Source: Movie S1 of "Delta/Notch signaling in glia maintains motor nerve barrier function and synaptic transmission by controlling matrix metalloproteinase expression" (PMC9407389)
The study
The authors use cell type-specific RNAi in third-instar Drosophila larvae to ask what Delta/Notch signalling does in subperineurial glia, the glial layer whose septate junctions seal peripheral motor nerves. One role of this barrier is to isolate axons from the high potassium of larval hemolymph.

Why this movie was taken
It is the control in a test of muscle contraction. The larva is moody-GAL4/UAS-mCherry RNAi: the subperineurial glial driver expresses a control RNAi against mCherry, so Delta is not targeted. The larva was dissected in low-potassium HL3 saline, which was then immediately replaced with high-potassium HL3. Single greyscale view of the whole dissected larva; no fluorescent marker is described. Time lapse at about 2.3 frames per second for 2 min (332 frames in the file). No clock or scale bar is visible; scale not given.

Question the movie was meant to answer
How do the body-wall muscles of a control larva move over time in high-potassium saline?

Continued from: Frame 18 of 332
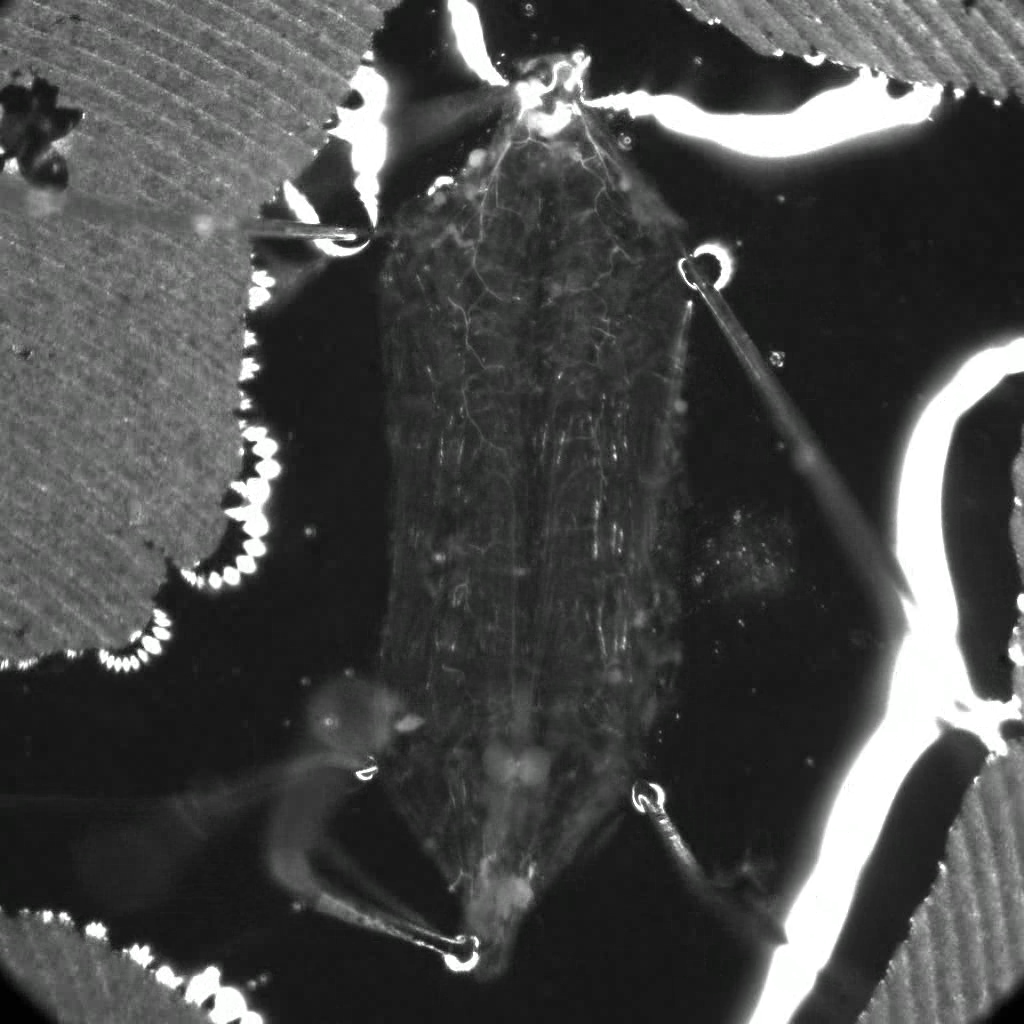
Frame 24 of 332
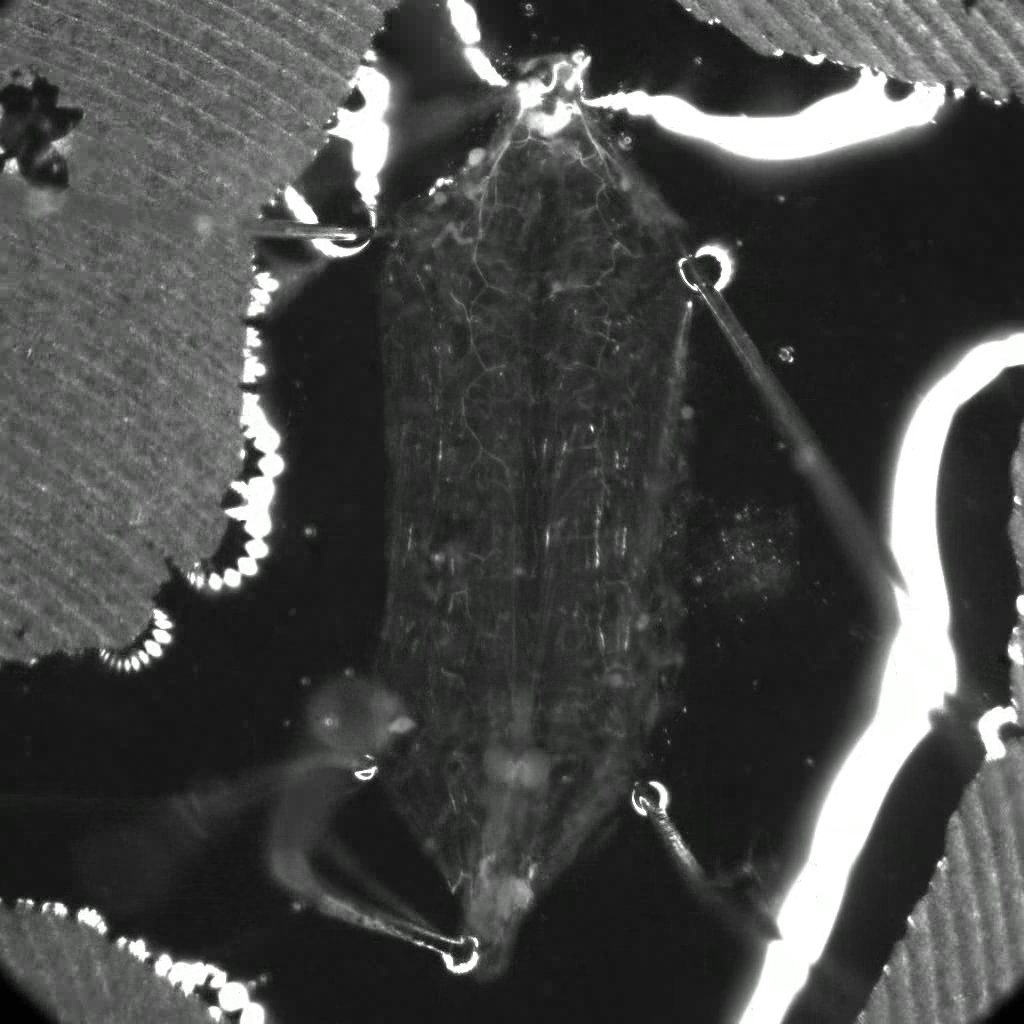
The body-wall muscles now shorten again, this time on both sides at once. Over about 2.6 s the middle wall moves headward by about 1% of the trunk's length on left and right alike, while the brain lobes and both pinned ends hardly move. In the posterior half the fine tracheae are drawn out: kinks in one long branch smooth out, and the nearby lateral margin bows outward. Fluid is also drifting beside the larva, but equal movement on both sides that fades toward the ends fits a weak contraction better than refraction, drag or movement of the whole preparation.

The ends are pinned, so a segment that shortens must stretch its neighbours; unchanged overall length is therefore weak evidence of rest. Straightening tracheae probably mark passively stretched wall, with shortening muscle nearer the head. Motor-neuron firing is the likelier source, since the first second already showed a twitch before the bath was changed; early direct potassium depolarisation of the fibres would need saline whose arrival is not evident. Whether this relaxes, recurs or persists will help separate them.

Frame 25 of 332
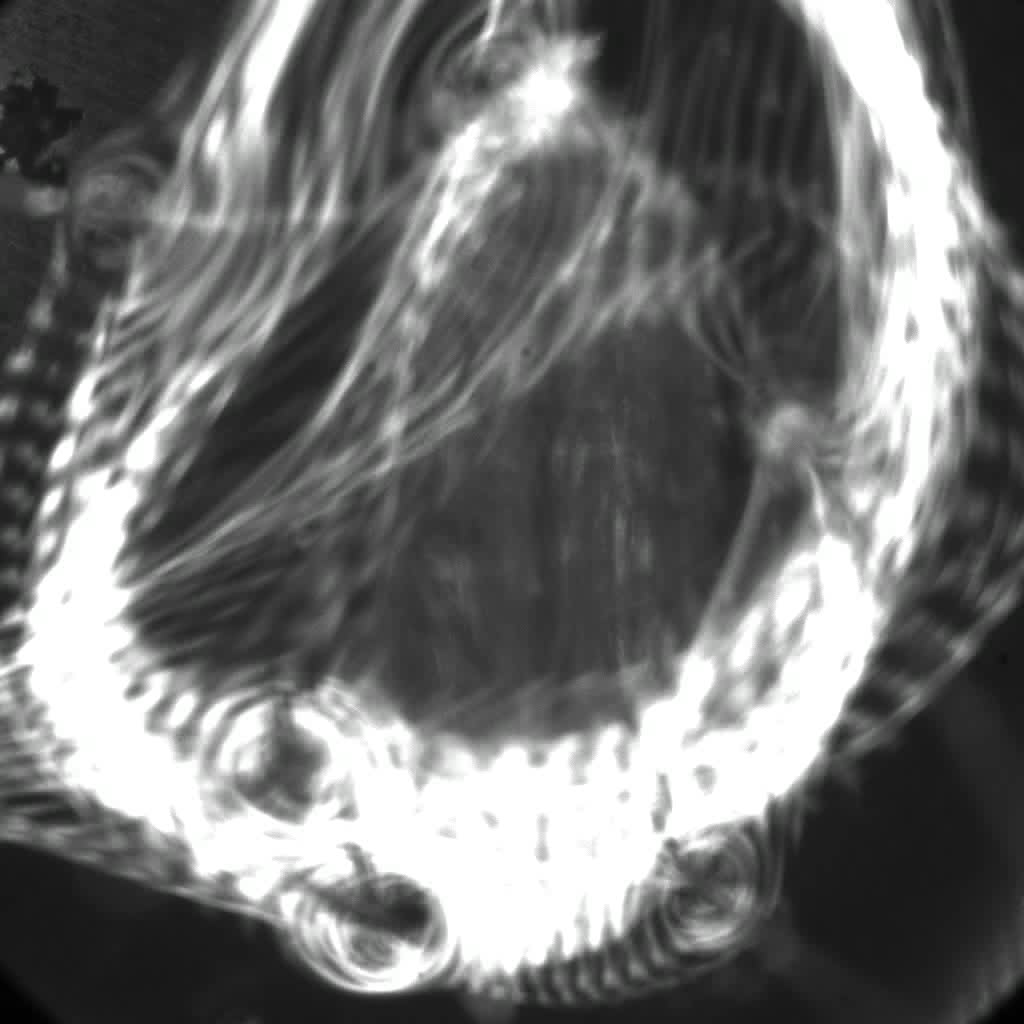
The muscles are probably meeting high potassium only now. In about 0.4 s a surge of liquid throws the bath surface over the whole fillet into steep waves, as fresh saline poured in would. This makes frame 25, not frame 11, the likelier start of the challenge. The weak posterior movement at frame 24 therefore probably preceded it, and spontaneous motor activity or fluid drag explains that movement better than potassium does.

Contraction cannot be judged here: the longitudinal muscles are glimpsed only in mid-trunk, and refraction through the moving surface makes the wall's apparent shift unreliable.

Stirring should carry potassium to the tissue faster than diffusion would. Raised outside potassium should depolarise the unsheathed fibres directly, and perhaps the motor terminals too, because in other work the glia cover neuromuscular junctions only partly. Axons within the nerves should stay protected longer if the septate junctions hold. An early response would thus not by itself mean a leaky barrier.

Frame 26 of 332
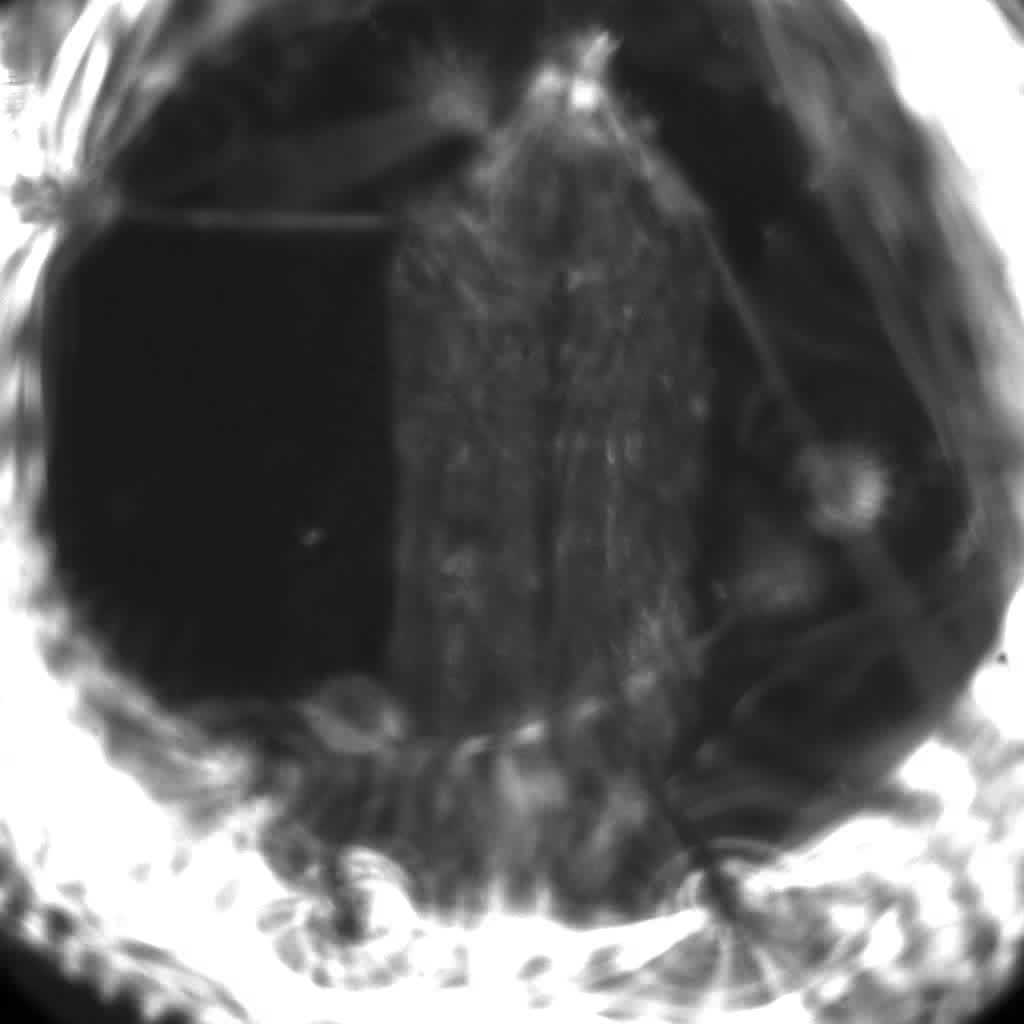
The body-wall muscles have probably just been covered by high-potassium saline, and they have not visibly contracted yet. About 0.4 s after the surge, the steep waves have cleared from most of the trunk and liquid now spreads beyond the fillet on all sides. The longitudinal muscles run straight on both sides of the midline. Bright streaks and spots in mid-trunk that could be glimpsed during the surge lie almost where they were, and the lateral margins look fairly straight. The head end, with the brain, is still blurred by moving liquid, so a local twitch there could be missed.

Potassium should now be starting to shift the fibres' membrane potential, but an unstirred layer at the tissue surface, calcium entry and force build-up would all delay shortening. The lack of an instant contracture therefore does not show that the fibres are insensitive. It also cannot test the glial seal, because any leak into the nerves would probably take longer to affect the axons.

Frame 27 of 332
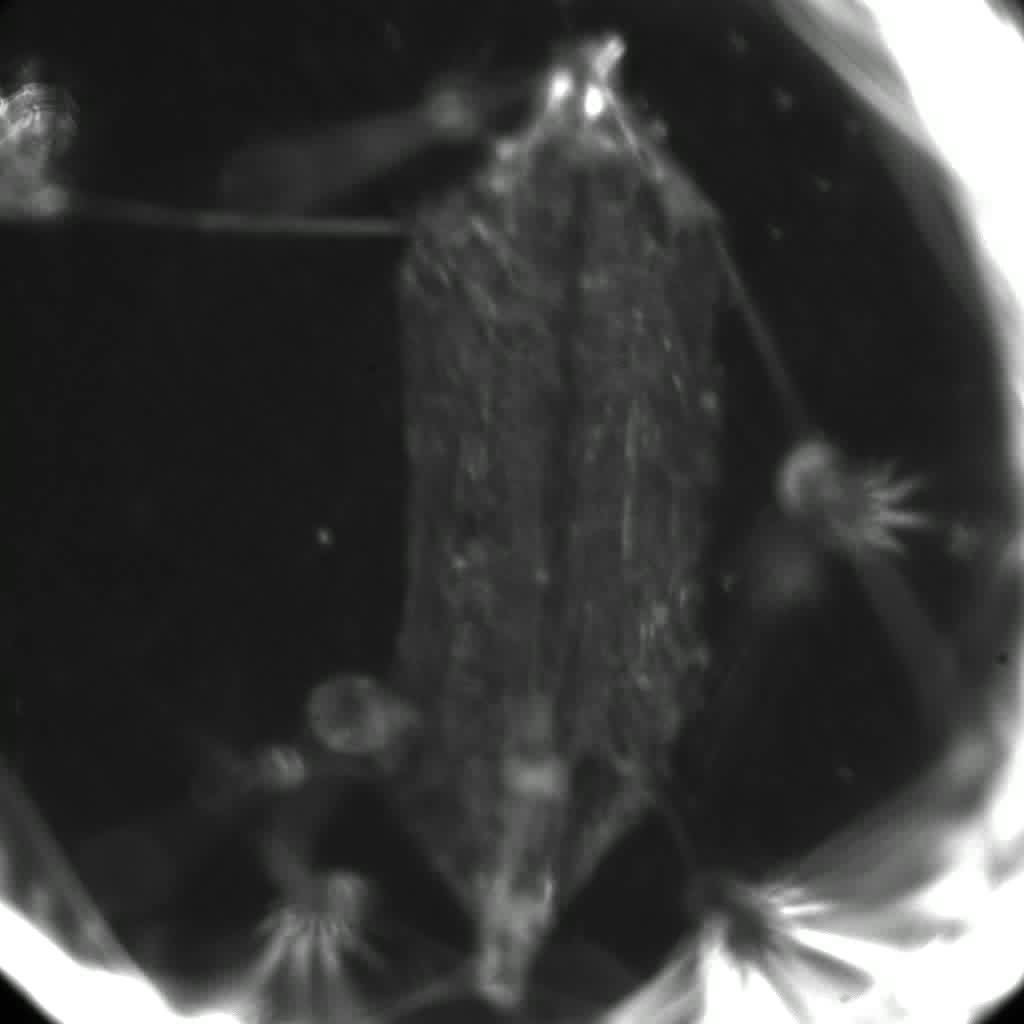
The body-wall muscles are now evenly covered, probably by high-potassium saline, and about 0.4 s after the last frame they still show no clear contraction. The fillet moves slightly sideways, but a speck outside the larva moves nearly as far in the same direction, so refraction or motion of the dish explains this better than muscle force. Landmarks along the longitudinal muscles barely change their spacing, and no segment bunches, though the tissue is still too blurred to show fine tracheae.

As the liquid settles, the narrow head end becomes readable again. The pale midline body near it is the brain, while the paired bright points at the opposite end fit the air-filled posterior spiracles, so both pinned ends can now serve as fixed landmarks.

Potassium may be depolarising the unsheathed fibres, but any shortening is still too small to see. This is too early to judge the glial seal; clearer optics now make later movement easier to attribute to muscle.

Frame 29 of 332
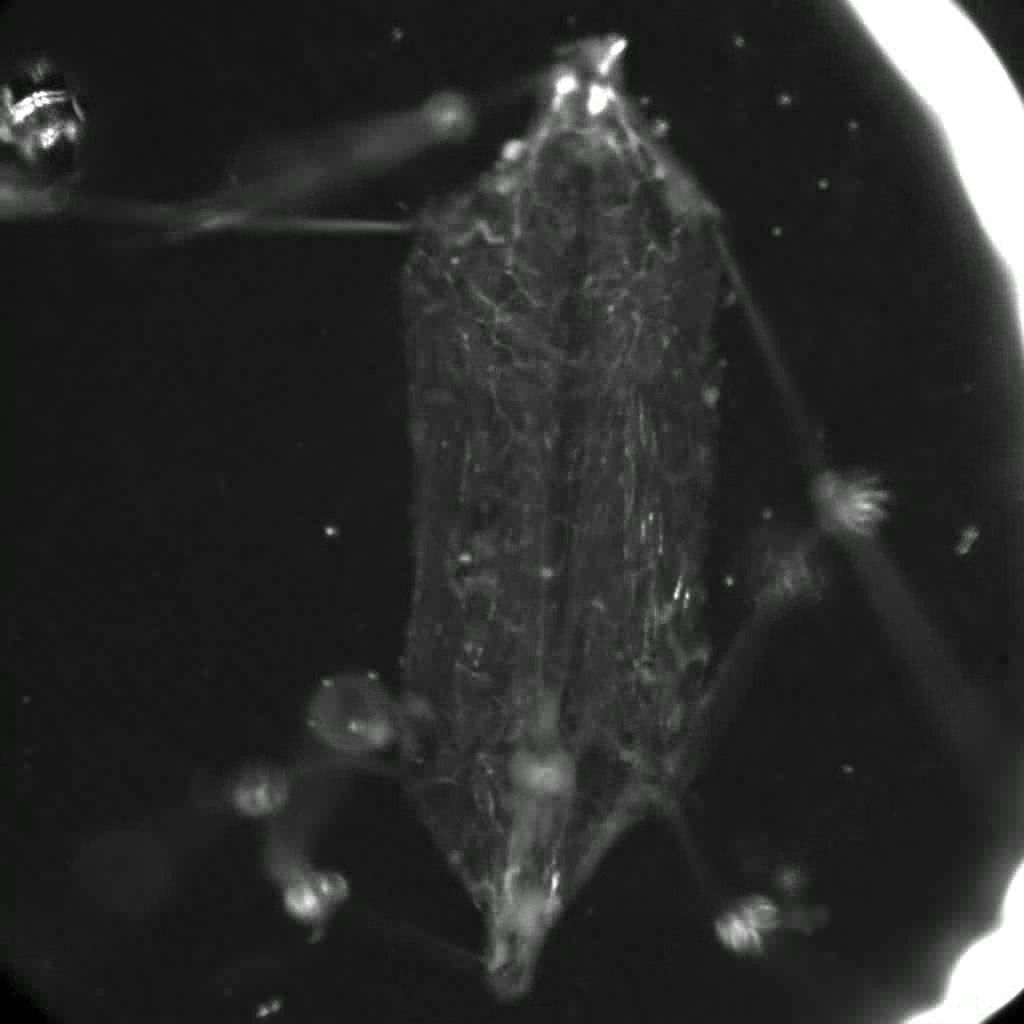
The body-wall muscles have probably begun to contract, within about 2 s of the surge. As the water clears, tail-half tracheal side branches that ran nearly crosswise in the last sharp view before the surge now slant steeply headward toward the midline, and faint oblique folds cross the wall there. The spiracles and the brain hold their places, and specks outside the larva shift only slightly. The wall near the midline has therefore probably been pulled headward by shortening longitudinal fibres. Clearing optics could sharpen branches but would not readily turn them in this uneven way, although residual refraction cannot be excluded.

This quickly after the saline change, potassium may be acting directly on the unsheathed fibres. It could also open motor terminals, because at the larval neuromuscular junction the sealed glial sheath stops just before the first bouton (PMC3362601). A reflex to the surge, or continued spontaneous firing, is equally possible, so onset alone does not test the nerve seal.

Behind the brain lobes, a short pale stalk is probably the ventral nerve cord, and the thin strands running on toward the tail are probably segmental nerves.

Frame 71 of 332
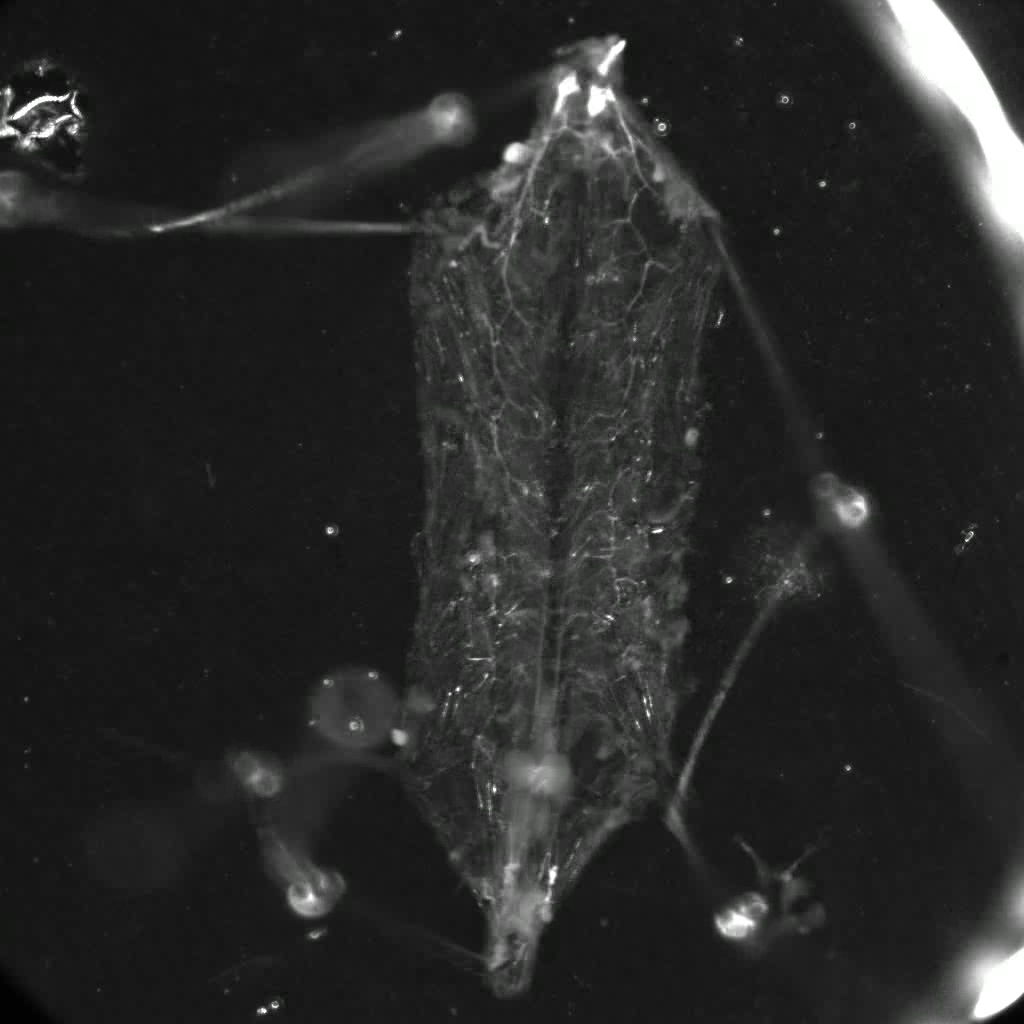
The body-wall muscles are now contracting strongly, and a zone of shortening travels along the trunk. The fastest movement comes early: over frames 30 to 35 the wall between tail half and mid-trunk moves headward while the wall nearer the head moves tailward, so middle segments shorten between them. Movement then slows until about frame 56. From about frame 58 to frame 70 a second shortening starts in mid-trunk and passes headward on both sides, crossing about a quarter of the trunk in roughly 5 s. By frame 71 parts of the middle wall have lost about a third of their length, tail-half tracheae are drawn into longer, straighter paths, and the trunk has narrowed by about 8%. The nodule on one lateral margin has moved headward and inward since about frame 36, while specks outside stay fixed.

Uniform potassium depolarisation of unsheathed fibres could raise tension but would not readily pass contraction from segment to segment. Motor-neuron waves would: in the isolated larval CNS, posterior-to-anterior waves last about 11 s and anterior-to-posterior ones about 5 s (PMC4637366). Direct effects on fibres and terminals may add to the early, held component.

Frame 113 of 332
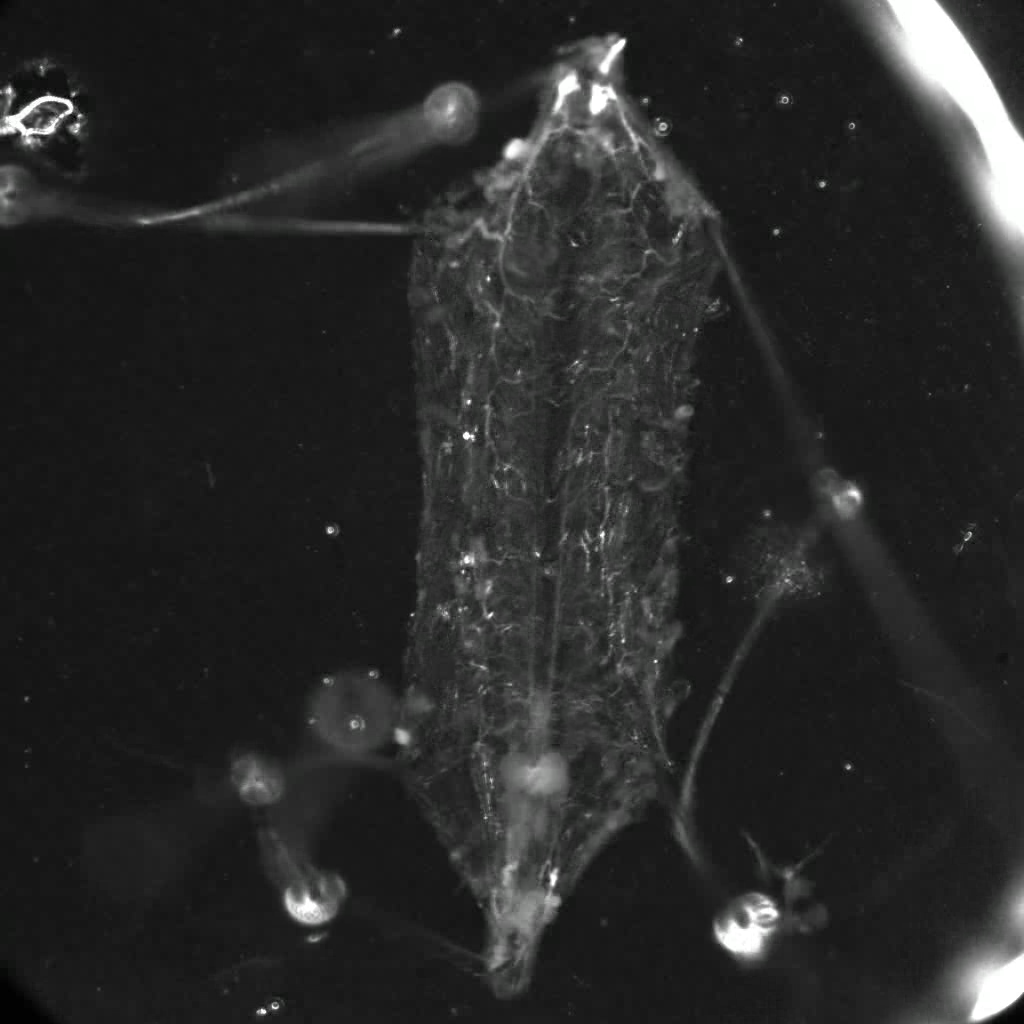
The body-wall muscles now pass shortening along the trunk in both directions. First, from about frame 78 to frame 85, tail-half segments shorten and the shortening spreads headward into the middle. Then, from about frame 95 to frames 106 to 110, a clearer zone of shortening starts nearer the head and travels tailward on both sides, crossing some 40% of the trunk in 5 to 6 s, with wall behind it lengthening again. Crosswise folds near the midline move tailward with it. By frame 113 tail-half tracheae are wavy, branches in the middle and head-side wall run longer and straighter, and the marginal nodule has moved back tailward, mostly after frame 99, while the brain and outside specks hold position.

A moving, two-sided zone that reverses direction is hard to explain by potassium spreading evenly over the fibres, or by fatigue. It resembles the forward and backward motor waves of the larval locomotor circuit, and the tailward one matches the roughly 5 s backward waves of isolated CNSs (PMC4637366). Axons are therefore probably still conducting behind a working glial seal, although no nerve activity is recorded. Glints along single fibres also change, fitting small local twitches.

